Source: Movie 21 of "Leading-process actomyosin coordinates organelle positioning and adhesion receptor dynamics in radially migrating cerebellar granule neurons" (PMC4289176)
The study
The authors culture cerebellar granule neurons from postnatal day 7 mice together with a few glia, film neurons migrating along glial fibres, and study organelles, cell contacts and the actomyosin cytoskeleton during migration.

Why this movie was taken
It is part of the description of adhesion receptors in migrating neurons, with no drug treatment described. The neurons express two probes. Green is JAM-C-pHluorin, an adhesion receptor tagged with a pH-sensitive fluorophore that fluoresces only at neutral pH, so it is meant to report receptor at the cell surface. Red is RFP-UTRCH-ABD, the utrophin actin-binding domain, used to label stable F-actin. Single merged panel, spinning disk confocal; the methods describe 10 µm z-stacks of 13 sections. One image every 5 min, 14 frames, about 1 h 5 min; the printed clock (h:min:s) runs from 00:01:54 to 01:06:52. Scale bar 10 µm. Cell parts and direction of migration are not labelled in the frames.

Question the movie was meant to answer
Where is surface JAM-C found on the neuron over time, and how does its distribution relate to F-actin and to any movement of the cell?

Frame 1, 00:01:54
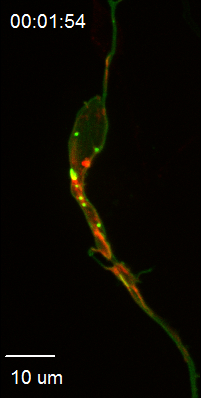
A cerebellar granule neuron migrates by two-stroke motion: known work shows that it extends a leading process along a glial fibre, actomyosin in the process's proximal dilation contracts, and the centrosome and then the nucleus advance. To turn that force into movement, the cell must grip its substrate and later let go. JAM-C is one candidate grip, and the pHluorin tag should report the receptor exposed at the surface, while UTRCH-ABD marks stable F-actin. The experiment asks whether the adhesions sit where the actin sits, and whether both shift as the soma moves.

Here the neuron is bipolar and elongated. A thick process, probably the leading one, leaves one end of the soma and a thin process leaves the other. JAM-C faintly outlines the whole cell, so receptor is spread over the membrane, but it is also concentrated in a large patch where the soma narrows into the thick process and in several puncta further along. F-actin is enriched in this same region, running as bundles down the process past short side protrusions, and is sparse through the rest of the soma, where the unlabelled nucleus probably lies. The puncta may be adhesions, but receptor in near-neutral vesicles would also fluoresce. The glial fibre is unlabelled, and one frame cannot show movement.

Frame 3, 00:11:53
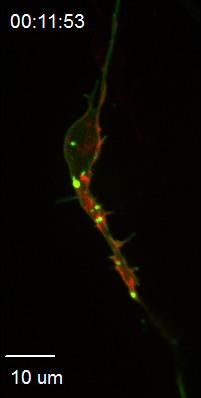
The neuron appears to have begun a small step toward the thick process, supporting its identity as the leading one. The soma has become shorter and rounder and advanced roughly 2 µm in 10 min, leaving thin membrane strands at its rear that look like retraction fibres, though stage drift could account for part of this.

The large JAM-C patch at the soma neck moves forward with the soma, mostly in the second five minutes, while the F-actin clump opposite it moves about 3 µm, mostly in the first. A fixed grip should stay put while the cell body approaches, so the patch is probably a sliding or remodelling adhesion, or a receptor-rich compartment carried along.

F-actin in the leading process reorganises in two stages. Halfway through, it packs into the stretch next to the soma, where JAM-C patches also enlarge, and leaves the next several micrometres of process almost bare; by the end it has refilled that stretch as shorter patches with new side spikes. This may be a brief proximal contraction, but turnover would look similar. F-actin is now also stronger along one flank of the soma. JAM-C puncta have regrouped among the proximal actin, and a bright one marks the far end of the actin-rich stretch. Beyond it the process looks fainter, perhaps thinner or out of focus.

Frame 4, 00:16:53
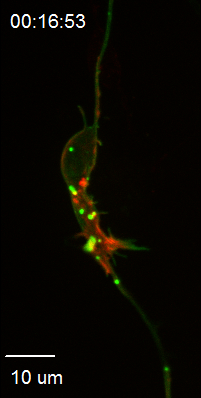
The neuron appears to be contracting its proximal leading process while drawing its rear forward. The soma's rear advances about 4 µm but its neck only 1 to 2 µm, leaving a rounder soma with one thin strand behind. The stretch from the neck to the JAM-C punctum marking the end of the actin-rich zone shortens from about 25 to 20 µm, if it is the same punctum. Whole-cell drift cannot explain that shortening, though the process also shifts sideways.

F-actin gathers into a broad hub, with cables converging on a fan-like side protrusion whose tips carry JAM-C but little UTRCH-ABD, suggesting membrane that lacks stable actin. A new JAM-C patch, about 3 µm across, sits on the opposite flank, partly overlapping actin. It probably formed by puncta coalescing or fresh receptor delivery, perhaps making a new grip ahead of the soma. Meanwhile the neck patch shrinks and elongates, as if its receptor is being redistributed; its actin clump persists.

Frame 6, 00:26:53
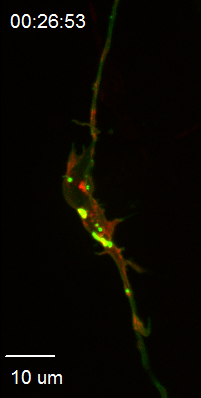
The neuron is completing a somal advance, pulling its cell body toward the JAM-C patch ahead. The soma's front moves about 4 to 5 µm, mostly in the first five minutes. Over the same five minutes the forward patch lengthens to about 6 µm and its centre is drawn about 2 µm back toward the soma, before returning almost to its place at about 5 µm long. The gap between the two patches narrows from roughly 11 to 7 µm, because the soma approaches. The forward patch therefore yields under load and recovers, as a compliant grip might, though receptor spreading along it would look similar. The neck patch instead travels with the soma; it briefly enlarges before compacting, so its earlier shrinkage was not lasting loss. Both patches overlap UTRCH-ABD, though projection could exaggerate this.

The F-actin clump moves less than 1 µm, so the soma has overtaken it, correcting my view that it travels with the soma. The actin hub spreads, then thins, as stable F-actin extends along the straighter leading process to a distal swelling. Late in the interval, F-actin also gathers in the spiky rear, probably aiding retraction there.

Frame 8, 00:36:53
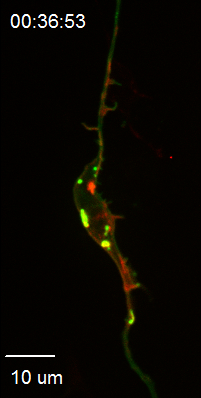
The neuron has largely paused between steps and is reshaping around its JAM-C patches. The neck patch and rear F-actin clump each advance 1 µm or less. Soma volume nevertheless spreads into the formerly narrow, actin-rich dilation, whose F-actin thins, so the neck patch now lies along the soma's flank and the forward patch marks its new neck. Without a nuclear label, I can't say whether the nucleus moved.

JAM-C is probably redistributing within each patch: the neck patch elongates to about 4 µm, while the forward patch compacts from 5 to 2 µm. The forward patch shifts about 2 µm ahead, then returns, weakening my reading of it as a fixed grip.

At the rear, the spiky F-actin folds into a loop against the trailing process, then disappears as the soma tapers smoothly, consistent with completed retraction. Stable F-actin ahead now concentrates in the leading process beyond the forward patch, around a side protrusion, possibly preparing the next pull. The soma's side spike briefly extends a JAM-C-bearing, actin-poor tip before shortening.

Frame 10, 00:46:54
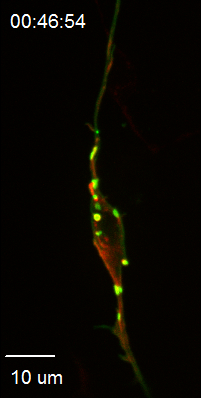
The neuron makes its clearest step of the movie, ending the pause: the broad part of its cell body advances roughly 5 µm along the leading process, almost all of it in the first five minutes. The rear advances about 6 µm, so its retraction was not complete, as I had suggested. The leading process straightens, suggesting tension. Stable F-actin fills the tapering front of the soma, then concentrates along one side of it, probably pulling the cell body forward.

The F-actin clump barely moves and now sits where the soma meets the trailing process. The original JAM-C patch first goes about 1.5 µm forward with the step; a rounded patch in the soma's rear half, probably the same one, is then back within 1 µm of the start. The soma is therefore mostly passing this patch rather than carrying it as before, consistent with a loose anchor or a retained vesicle, though several puncta nearby make its identity uncertain.

By the end, fresh JAM-C patches mark the new leading neck and the trailing process, where F-actin had gathered five minutes earlier. Another appears on the opposite flank, beside the side spike. The receptor has probably regrouped into new contacts, but the former forward patch can't be traced confidently.

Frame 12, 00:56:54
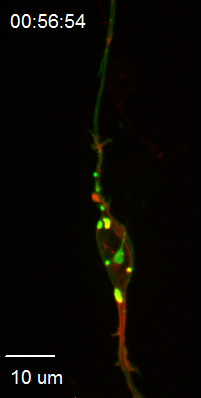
The neuron makes a second, smaller advance, bringing the broad part of its soma about 3 µm forward into its tapered front while its rear follows by about 4 µm. The JAM-C patch at the leading neck moves only about 1 µm, early on, then stays put, elongating before compacting, so the broad soma now abuts it. It behaves like a grip toward which the cell body is drawn, though that is inferred from position alone.

Stable F-actin leaves the soma's front and, by the end, fills the leading process beyond this patch, probably preparing another pull. Cables also run from the rear along one flank; squeezing from behind is possible, but in granule neurons elsewhere traction measurements found no rear pushing force [PMC7490296].

The trailing-process JAM-C patch shrinks, loses its actin overlap and slides about 4 µm toward the soma, so it was not the lasting contact I suggested; it is probably releasing. The F-actin clump, now behind the soma, also creeps about 2 µm toward it. The original patch probably now sits at the soma's rear edge, beside a second, enlarging patch. A broad JAM-C body over the soma, probably derived from the flank patch, draws out a thin tail toward the flank as it moves forward, suggesting a tethered membrane compartment or a stretched surface patch.

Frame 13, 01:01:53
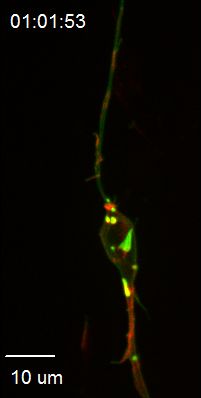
The neuron pauses and slackens slightly after its advance: along the axis, its broad soma and leading-neck JAM-C patch fall back by about 1 to 1.5 µm instead of stepping on. Only the base of the trailing process still draws in. The F-actin clump there advances about 2 µm and closes on the paired rear JAM-C patches, from about 5 to 3 µm, probably by local contraction. The whole cell also shifts sideways, perhaps through drift, so distances within it are safer to read.

The leading-neck JAM-C patch stretches from about 3 to 4 µm, and its distance to the rear patches shortens by nearly 1 µm. It is therefore slipping slightly rearward, or remodelling under tension, which weakens my reading of it as a fixed grip. It still overlaps stable F-actin, which remains strong in the leading process while the soma's flank cables weaken toward the rear, so another pull is possible.

A thin, JAM-C-bearing, actin-poor filament, about 6 µm long, now projects beside the neck, perhaps a probing filopodium or a retraction fibre. The tailed JAM-C body widens into a bright wedge tapering to the flank near a side spike; it may be a surface fold or a compartment linked to the membrane.

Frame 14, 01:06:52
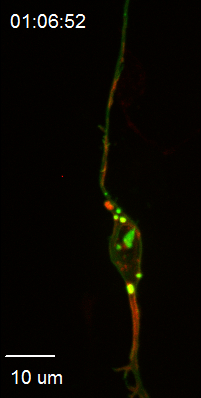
The neuron ends the movie between steps, holding its front while it rebuilds its grip and its actin. The leading-neck JAM-C patch compacts from about 4 to 2 µm but barely moves along the axis, with UTRCH-ABD still overlapping it. It does not recover the ground it lost over the previous five minutes, and its distance to the rear patches changes by less than half a micron. The rearward slip therefore persists, so reshaping of the patch cannot be the whole explanation, and any grip here is a yielding one. The broad part of the soma regains about 1 µm, and a small flank patch slides almost 2 µm toward the neck, perhaps joining this contact.

At the rear, the soma shifts sideways while the F-actin clump nearly stays put, so the clump separates slightly from the JAM-C patches; the local contraction I proposed did not last. The JAM-C wedge shortens, as a relaxing fold or compartment might.

Stable F-actin lines the leading process as near-parallel cables toward newly branched side protrusions. Overall, JAM-C concentrates near actin at both soma poles and reorganises around steps, but position alone cannot prove adhesion.

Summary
A granule neuron migrates by extending a leading process, gripping its surroundings and using actomyosin to bring the soma forward; the pulling and gripping here are inferred. From 00:01:54 to 01:06:52 this neuron's soma advanced roughly 20 to 25 µm toward its leading process, in uneven steps; a faint neighbouring cell's process showed no matching forward shift, so drift is not the main cause. By 00:16:53 its rear had been drawn in, stable F-actin had gathered ahead of the soma, and a new JAM-C patch had appeared there. The soma front then moved up toward that patch by 00:26:53. After a near pause, with soma volume spreading into the actin-rich dilation by 00:36:53, the clearest step, about 5 to 6 µm, came before 00:46:54. The broad soma then moved another 3 µm, up to a JAM-C patch at the leading neck that advanced only about 1 µm (00:56:54), before both fell back by about 1 to 1.5 µm (01:01:53). The neuron ended between steps, with stable F-actin cabled along the leading process and JAM-C patches at both soma poles.

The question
The movie answers this partly. JAM-C-pHluorin faintly outlines the whole neuron but concentrates in patches at the soma neck, in the proximal leading process and, later, at the soma's rear. Several large patches overlap UTRCH-ABD (00:16:53, 00:36:53, 00:56:54, 01:06:52). Signal bleed-through is unlikely to explain this, because some equally bright JAM-C puncta carry almost no UTRCH-ABD. The strongest F-actin clump and much of the leading-process F-actin lack concentrated JAM-C. As the soma advances, new patches appear ahead, and the original neck patch probably ends up at the rear. Some patches hold within 1 to 2 µm while the soma moves; others slide, and even the steadier ones yield a little. The movie cannot show whether patches are adhesions: the glia are unlabelled, projection can exaggerate overlap, and near-neutral vesicles would also fluoresce.

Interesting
First, the soma overtakes the bright F-actin clump, which lies near its front at 00:01:54, in its rear half at 00:36:53 and behind it at 00:56:54. From 00:06:53 to 00:51:53 the clump shifted only about 3 µm while the widest part of the soma advanced about 17 µm, so drift cannot explain it. It could be an anchored contractile node or a probe aggregate (passage confident, function not). Phalloidin, myosin II labelling and photobleaching would help.

Second, the trailing JAM-C patch shrank, lost F-actin overlap and slid toward the soma by 00:56:54, while the actin-overlapping neck patch moved only about 1 µm; the neck patch then slipped back about 1.5 µm but persisted. Actin coupling may decide which contacts persist (low confidence, few patches). Label the glia, track many patches, and inhibit myosin II or actin assembly.

Third, an actin-poor JAM-C body over the soma drew out a tail by 00:56:54, widened, then shortened by 01:06:52. It may be a neutral membrane compartment or a surface fold (shape change clear, identity uncertain). Brief external acid should quench only surface receptor; a membrane dye and z-sections would test for a fold.

